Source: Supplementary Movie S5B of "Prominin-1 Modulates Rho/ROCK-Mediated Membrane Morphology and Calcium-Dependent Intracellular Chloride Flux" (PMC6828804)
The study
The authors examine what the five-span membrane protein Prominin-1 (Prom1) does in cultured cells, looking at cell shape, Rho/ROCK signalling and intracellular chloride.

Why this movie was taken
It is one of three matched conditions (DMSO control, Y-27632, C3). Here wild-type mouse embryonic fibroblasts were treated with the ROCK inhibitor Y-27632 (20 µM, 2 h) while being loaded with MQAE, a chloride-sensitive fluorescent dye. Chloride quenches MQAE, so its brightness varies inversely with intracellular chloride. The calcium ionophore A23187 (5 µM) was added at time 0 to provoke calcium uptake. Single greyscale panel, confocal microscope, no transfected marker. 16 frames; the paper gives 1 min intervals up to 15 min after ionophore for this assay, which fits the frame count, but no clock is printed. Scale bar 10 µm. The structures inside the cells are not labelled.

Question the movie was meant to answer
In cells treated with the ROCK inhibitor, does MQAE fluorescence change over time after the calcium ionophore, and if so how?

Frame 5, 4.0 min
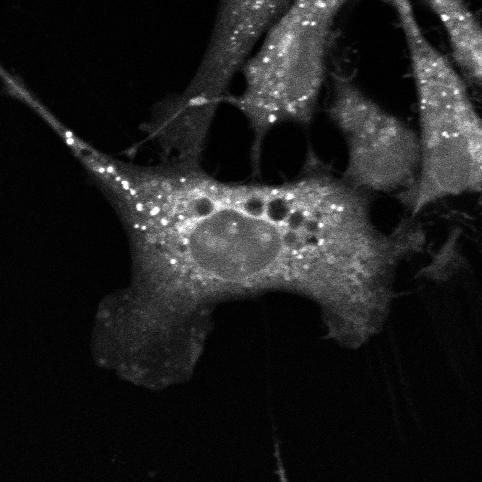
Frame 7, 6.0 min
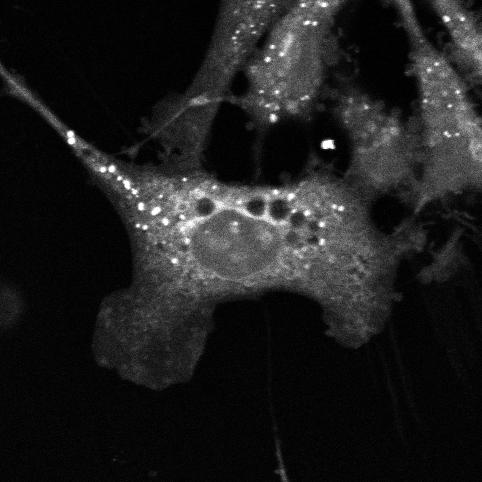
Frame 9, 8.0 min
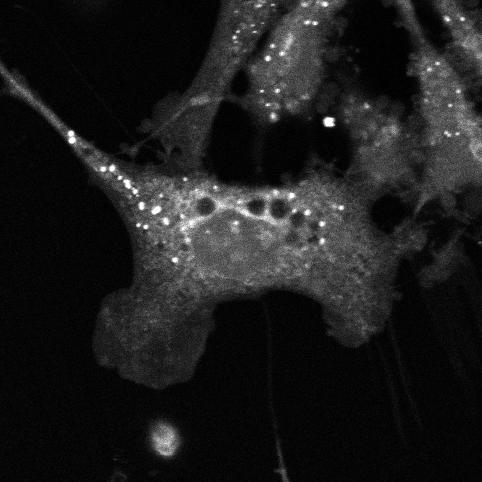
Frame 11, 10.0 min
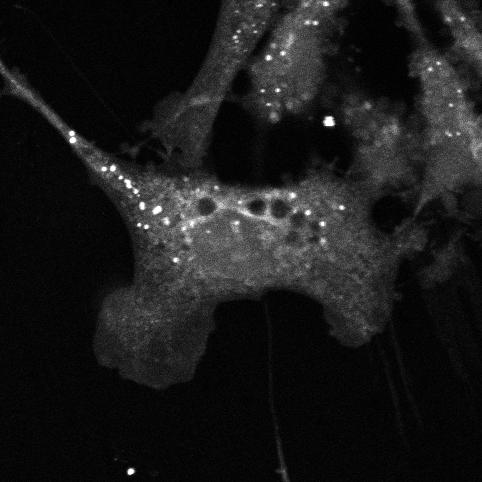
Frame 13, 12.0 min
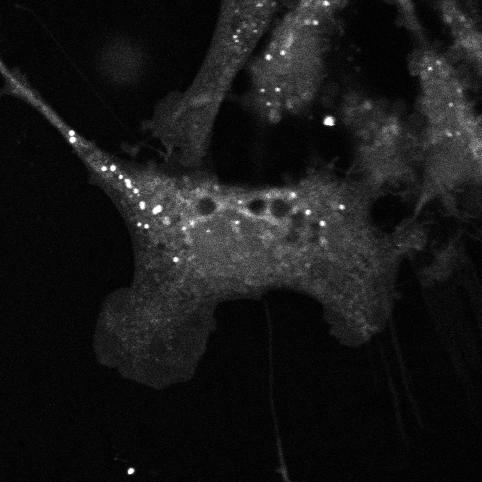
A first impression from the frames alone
MQAE falls after ionophore under ROCK inhibition; the late rise expected from chloride exit is missing. Frames: after an uneven early rise, most cell bodies dim steadily, and late on the nucleus, cytoplasm and lamellae of the central cell dim together. Known: chloride quenches MQAE, so net chloride exit should brighten cells. The earlier notes report that the matched DMSO cell ended brighter and the C3 cells brightened strongly. Inference: ROCK activity may be needed for calcium-evoked chloride exit, or inhibited cells may take up chloride. The difference between C3 and Y-27632 is unexplained if both act on one linear Rho-ROCK pathway. Bleaching, dye leakage and a sinking optical section could also produce the fall.

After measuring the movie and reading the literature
ROCK-inhibited cells dim, but not clearly from chloride
In one movie of fibroblasts given a ROCK blocker, a chloride-sensitive dye ended dimmer than it began in most places, but two pieces of loose debris and a cell footprint fibre faded late as well and the focus probably shifted, so the dimming cannot be read as chloride entering the cells; the weakened brightening is already in the paper.

What cannot be tested comes first: there is no z-stack, ionophore-free control, chloride calibration or second Y-27632 movie, so the cause of the dimming remains inferred.

MQAE is quenched by chloride, so chloride leaving a cell should brighten it. In this field of ROCK-inhibited fibroblasts, 8 of 11 measured regions instead end below their first-frame level (0.49-0.82), and 3 of 11, all thin, end slightly above it (1.11-1.17). The dimming is real in the pixels.

Its pattern is not a clean chloride signal. Between frames 1 and 2 the lamella loses two thirds of its light and the background drops threefold, yet three of three tall upper cells brighten, as an upward focus jump would do. Over frames 5 to 10 thick parts dim while two thin regions brighten and the nuclear outline fades by eye, consistent with a sinking plane. From frame 11 to 16 all 11 cell regions fall to 0.61-0.84, and so do 2 of 2 lodged debris pieces (0.56, 0.73) and the one retraction fibre measured (0.59). Debris presumably transports no chloride, so bleaching, instrument change or dye loss fits this phase better.

Some measurements go the other way. One debris piece is flat over frames 8-11 while nearby cytoplasm falls by a fifth; bright puncta, partly saturated, do not fade in step; further sinking should have brightened the fibre and debris late on; and the fibre is cell-derived. The upper cells had already fallen to 0.46-0.61 of frame 2 by frame 11, mostly before any reference existed. Dye leakage from these blebbing cells, or chloride entry, is not excluded; the 'low-chloride' bath holds about 136 mM chloride by its recipe.

Milder late falls occur without Y-27632 in 2 of 5 other movies, Prom1-knockout and deltaKLAKY; none of the 5 falls and stays far below its start. The DMSO comparison is weak: that field first dims to 0.66, then its bright areas double in one frame as background drops, which looks optical.

The paper already reports that Y-27632 and C3 blunt the rise. Fig 5D shows Y-27632 at about 3, drifting to 2.4, above its start and not different from C3. The C3 puzzle is thus between example fields (3.31 v 0.67). Supplementary Fig 7B shows this field as typical.

Verdict: weaker rise, already in the paper; net fall, probably focus plus bleaching or dye loss; chloride uptake, unsupported.

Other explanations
1. Dye leakage from ionophore-damaged, blebbing cells (~40% as contributor, compatible with the main reading): for, 3 upper cells peak first and end lowest or nearly so (0.49-0.59); against, the central cell's right cytoplasm ends at 0.54 with little blebbing. Untested: no leak marker.
2. Photobleaching as the sole cause (~12%): for, shared late fading; against, region-specific peaks, flat debris in frames 8-11, and no fall in DMSO, C3 or wild-type movies (laser settings unknown, brightening could mask it).
3. Net chloride uptake under ROCK inhibition (~10%): for, the 'low-chloride' bath holds about 136 mM chloride by its recipe (my sum), so entry is possible, and the early fall has no reference; against, non-cell debris also fades late and the published 12-cell mean stays above its start.
4. Reduced calcium-evoked chloride exit under Y-27632 (paper's claim; ~45%; this movie cannot test it): for, Fig 5D; against, the DMSO example's rise contains one-frame steps, 6>7 (bright areas x2.01, background x0.82) and 8>9 (x1.28, x0.84), which look optical. It does also rise slowly from 1.26 (frame 9) to 1.53.
5. Real C3 v Y-27632 split (~7%): for, example movies 3.31 v 0.67; against, groups n.s. in Fig 5D, and background in the C3 movie also rises 4.7 to about 16 before settling at 14.

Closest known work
Nearest: PMC6828804 (source; passages, Fig 5, Supplementary Fig 7 opened): same cells and claim that Y-27632 blunts the MQAE rise; its 12-cell mean stays above start. Left as new: only that this one field ends below its start.
PMC7392015 (opened): MQAE and RhoA/ROCK in airway cells; high chloride activates RhoA/ROCK and Y-27632 blocks downstream effects, the reverse causal direction; no ionophore time course in the passages read.
PMC4678706 (opened): MQAE in vomeronasal neurons; chloride exit gives a 12% rise, with calibration and a bleaching check, and cites bleaching in earlier work; no ROCK in the passages read.
PMC8481871 (opened, a check, my search terms found nothing; abstract seen): MQAE lifetime imaging in glia.
PMC7674831 (not opened, abstract only): review of TMEM16A signalling.

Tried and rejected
A check boxes and a check debris and nuclear-edge measurements used wrong vertical coordinates (sheet title strip) and are not used; redone in checks, except the nuclear edge, which rests on visual inspection. Global bleaching as sole cause and focus as sole cause both rejected (see rivals and best explanation). C3 region 'upL' ignored: its trace collapses, probably because the cell left the box. Searches found no report of ROCK inhibition turning an ionophore-evoked MQAE rise into a fall; open titles and abstracts only.

